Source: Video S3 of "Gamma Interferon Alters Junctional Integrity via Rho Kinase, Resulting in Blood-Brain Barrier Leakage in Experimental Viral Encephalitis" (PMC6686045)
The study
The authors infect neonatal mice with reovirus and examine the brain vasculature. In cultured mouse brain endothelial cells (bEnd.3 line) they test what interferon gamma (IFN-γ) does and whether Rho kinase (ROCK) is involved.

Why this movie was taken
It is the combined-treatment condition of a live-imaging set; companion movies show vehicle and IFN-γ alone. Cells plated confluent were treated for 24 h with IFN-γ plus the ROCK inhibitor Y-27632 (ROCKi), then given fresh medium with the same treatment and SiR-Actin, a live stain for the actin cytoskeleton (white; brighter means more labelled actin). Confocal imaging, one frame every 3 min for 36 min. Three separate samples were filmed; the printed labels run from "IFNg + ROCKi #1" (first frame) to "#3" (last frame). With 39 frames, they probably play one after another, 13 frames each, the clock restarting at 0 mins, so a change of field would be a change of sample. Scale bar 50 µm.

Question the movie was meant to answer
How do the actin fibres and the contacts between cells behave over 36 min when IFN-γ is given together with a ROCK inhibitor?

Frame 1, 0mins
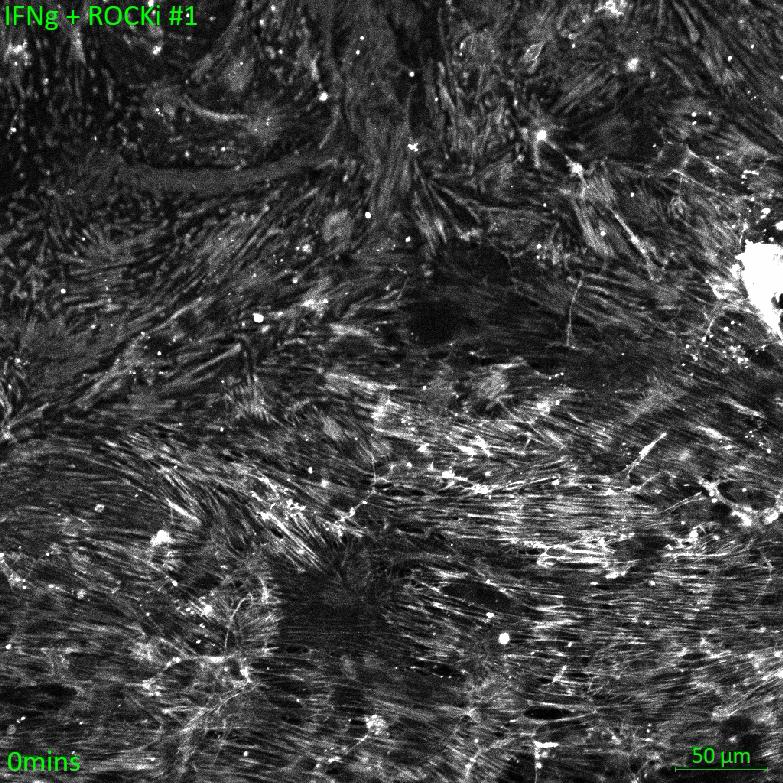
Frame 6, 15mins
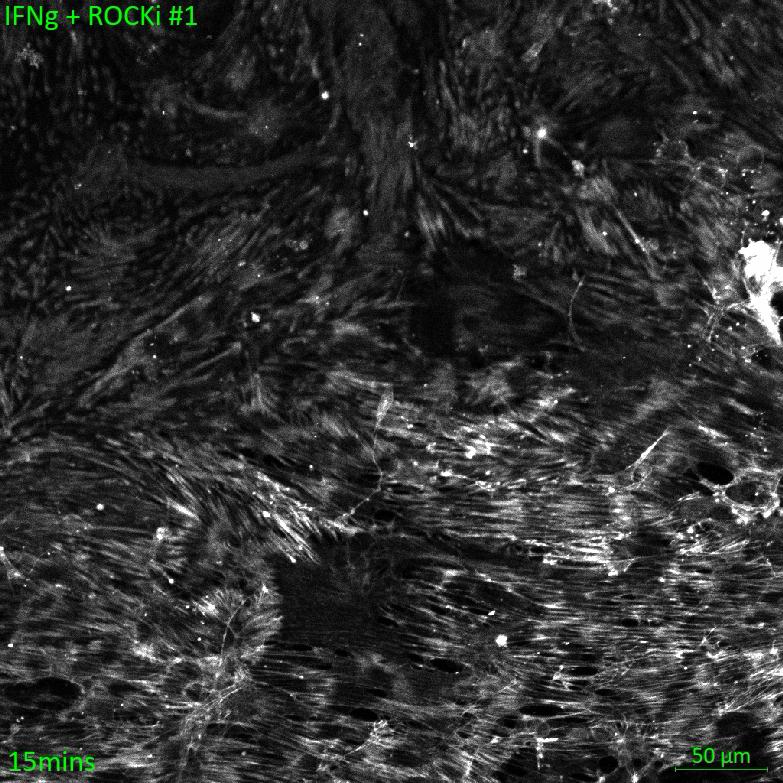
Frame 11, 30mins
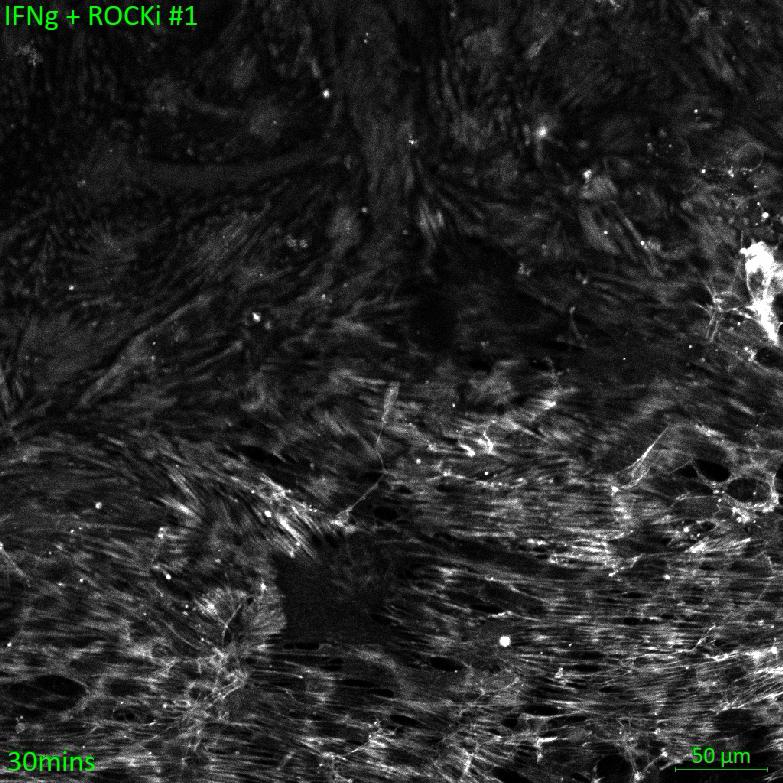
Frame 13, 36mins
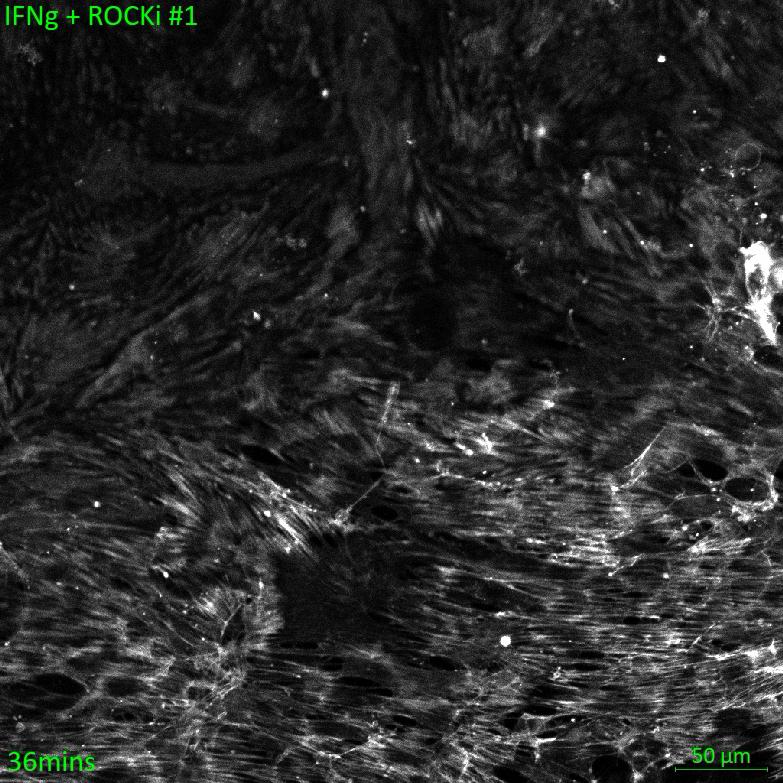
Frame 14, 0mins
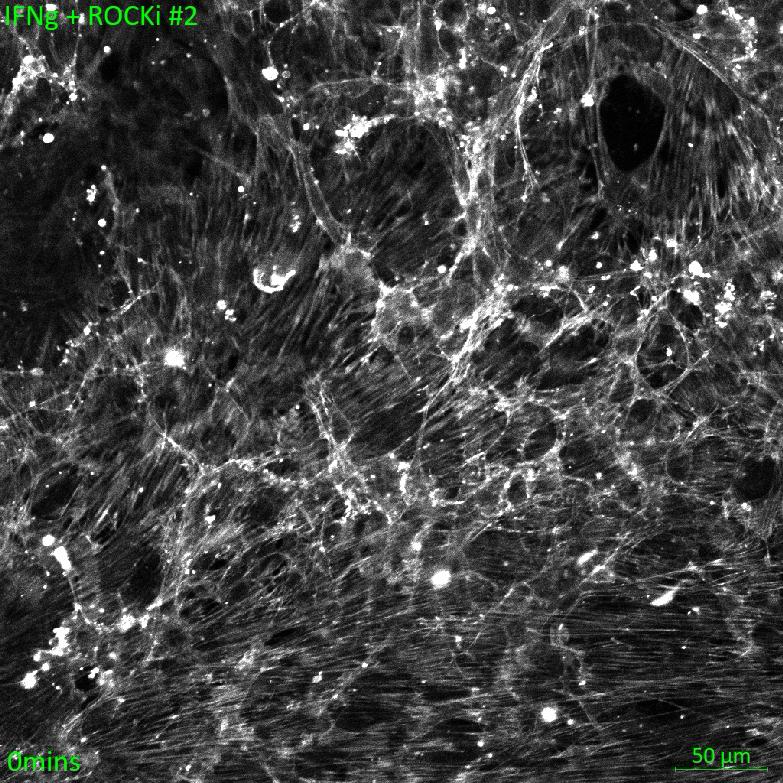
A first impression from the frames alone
New openings cluster in the first minutes of each run, although the cells had already had 24 h of drug. Seen: in sample 1 an opening appears within 3 min and has nearly stopped growing by 15 min. In sample 2 slits become clear ovals from 3 min. In sample 3 several openings appear or widen by 9-15 min. Later changes are more mixed, with holding, closing and some late opening. Inference: a sheet at steady state after 24 h should not restart the same behaviour whenever filming starts. The shared trigger may be the medium and dye change, temperature or flow, the imaging light, or actin stabilisation by SiR-Actin, rather than IFN-γ or ROCK inhibition. This matters because the movie is read as a drug phenotype, and openings also form in the companion conditions.

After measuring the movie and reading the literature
Early gap burst is mostly stain contrast settling
Holes really do open in the drug-treated blood-vessel cell sheets after filming starts, but once the settling contrast of the stain is evened out, holes form only slightly faster early on and the early rise in hole area holds up in just one of three cultures, so a burst triggered by filming itself is not shown.

The first reader saw openings crowd into the first minutes of each run and inferred that starting to film, rather than IFN-γ or ROCK inhibition, sets them off. The decisive test, filming after different rest times or without dye, cannot be run on these movies. The test that could be run goes mostly against the clustering.

The holes are real. Ovals appear and widen between fibres in all three inhibitor cultures. Of 12 points measured, several grow mainly in the first 3-12 min, such as the one beside the branched border in sample 1 (42 to 1094 px by 9 min); others open or keep growing later.

But the image also changes. In nine of nine fields dark ground becomes darker relative to the field over 12-15 min and the first frame has the highest fine-texture ratio. Fading an 18 min frame to first-frame quality removes 43% of the number gain and 31% of the area gain.

When every frame is matched to that quality, early area growth stays front-loaded at all settings in only one of three inhibitor cultures, sample 2. Births are still somewhat more frequent early, in nine of nine settings, but p falls below 0.05 in one of nine and in none of the matched three. What is left is a small early excess, not a burst.

The companion movies do not settle a shared trigger. IFN-γ alone has a modest early excess of births, p<0.05 at two of three matched settings. Vehicle had the same medium change, dye and light; its excess ranges from none (p=0.79) to clear (p=0.001) depending on the setting, and in the latter case closures are early-weighted too. Its dark areas include nuclei and faint cells, so the vehicle counts are less trustworthy. I therefore claim neither that vehicle is negative nor that the trigger is shared.

The likely source of the contrast change is loading of SiR-Actin, added with fresh medium after the 24 h treatment; slow loading is known in embryos, but display scaling is not excluded. Medium exchange alone weakens another brain endothelial model over hours, so a handling effect is plausible but untested.

The paper's Fig. 8A already outlines the early rise and later stability in sample 2, without comment. Fig. 8B shows the drug effect in fixed phalloidin-stained cultures at 48 h, which needs neither filming nor SiR-Actin. What is left is a caution: gap counts from the first minutes of these movies mix biology with settling contrast. Actin alone cannot say whether holes lie within or between cells.

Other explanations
1. Shared handling trigger (medium/dye change, flow, temperature), no drug needed. For: medium exchange alone lowers resistance in a brain endothelial model (PMC6699694, a check, hours scale); vehicle shows an early birth excess at some settings (p=0.001 at 0.22 floor-subtracted and at matched 0.45; 0.038 at 0.35 floor-subtracted). Against: at those 0.22 and 0.45 settings vehicle closures are early-weighted too; vehicle excess is absent at the first matched setting (p=0.79); Fig. 8A outlines hardly change in vehicle. 0.15. The needed test, films after different rest times, cannot be run here.

2. IFN-γ-primed response to handling. For: modest early excess in IFN-γ fields. Against: not significant in ROCKi after matching. 0.15, untested.

3. SiR-Actin stabilising actin, or imaging light. No dye-free or unlit control; Fig. 8B shows the drug effect in fixed phalloidin cultures, so the drug phenotype does not need either. 0.05 as cause of the timing.

4. Transcellular holes from low ROCK tension: shape and re-closing fit, but IFN-γ alone also makes them and actin cannot place them within or between cells. Not a timing explanation; 0.05.

5. Focus settling: the first-frame texture change cannot be separated from noise; may form part of the transient.

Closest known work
Nearest: PMC6686045 (source, opened). Same movies; Fig. 8A draws the early rise for sample 2. Left as new: only the contrast correction and the birth/closure counts.

PMC6699694 (opened): medium exchange alone transiently lowers TEER of bovine brain endothelial co-cultures (1118 to 349 ohm cm2 at 4 h). Same: handling as trigger of barrier loss. Differs: hours, no gap imaging, no IFN-γ.

PMC8303455 (opened): SiR-Actin signal and signal-to-background rise for hours after addition. Same: contrast changes during filming. Differs: chick embryos, thicker and slower.

PMC5490010 (opened): toxin-induced transcellular holes with actin rims and re-closure. Same: shape. Differs: cause; location in the cell proven there, not here.

PMC12684325 and PMC8396467: abstracts only (natural-product actin probes affect actin dynamics; stretch induces endothelial gaps).
Six searches found no paper on gap-birth timing at the start of SiR-Actin filming.

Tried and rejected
- Loose dark-area detector: strong early births in most fields including vehicle, but inflated by the falling floor and by dark cells and nuclei.
- My first reading that ROCKi cultures reach balance by 15-20 min while IFN-γ keeps growing: dropped. Matched late area growth is 62/90/54%, 3/8/-7%, 36/31/8% in ROCKi and 68/62/74%, -7/-6/-10%, 28/10/19% in IFN-γ, so the two overlap.
- My first reading that vehicle never opens on balance: narrowed. Vehicle area rose in 3 of 3 fields at the 0.35/250 px setting floor-subtracted and at the matched 0.40/250 px setting. Vehicle dark areas include nuclei and faint cells, so the detector is less specific there.
- Matched-contrast areas of the large-hole fields are noisy (IFN-γ #2 changes sign of late growth), so small differences are not used.
- Flow script returned nothing; patch motion is at sub-pixel limits and unused. Local frame-to-frame similarity is lowest within the first two intervals in all fields, which noise could also cause.
- A check stopped early; rerun in a check. Brightness steps inside runs have no known cause.

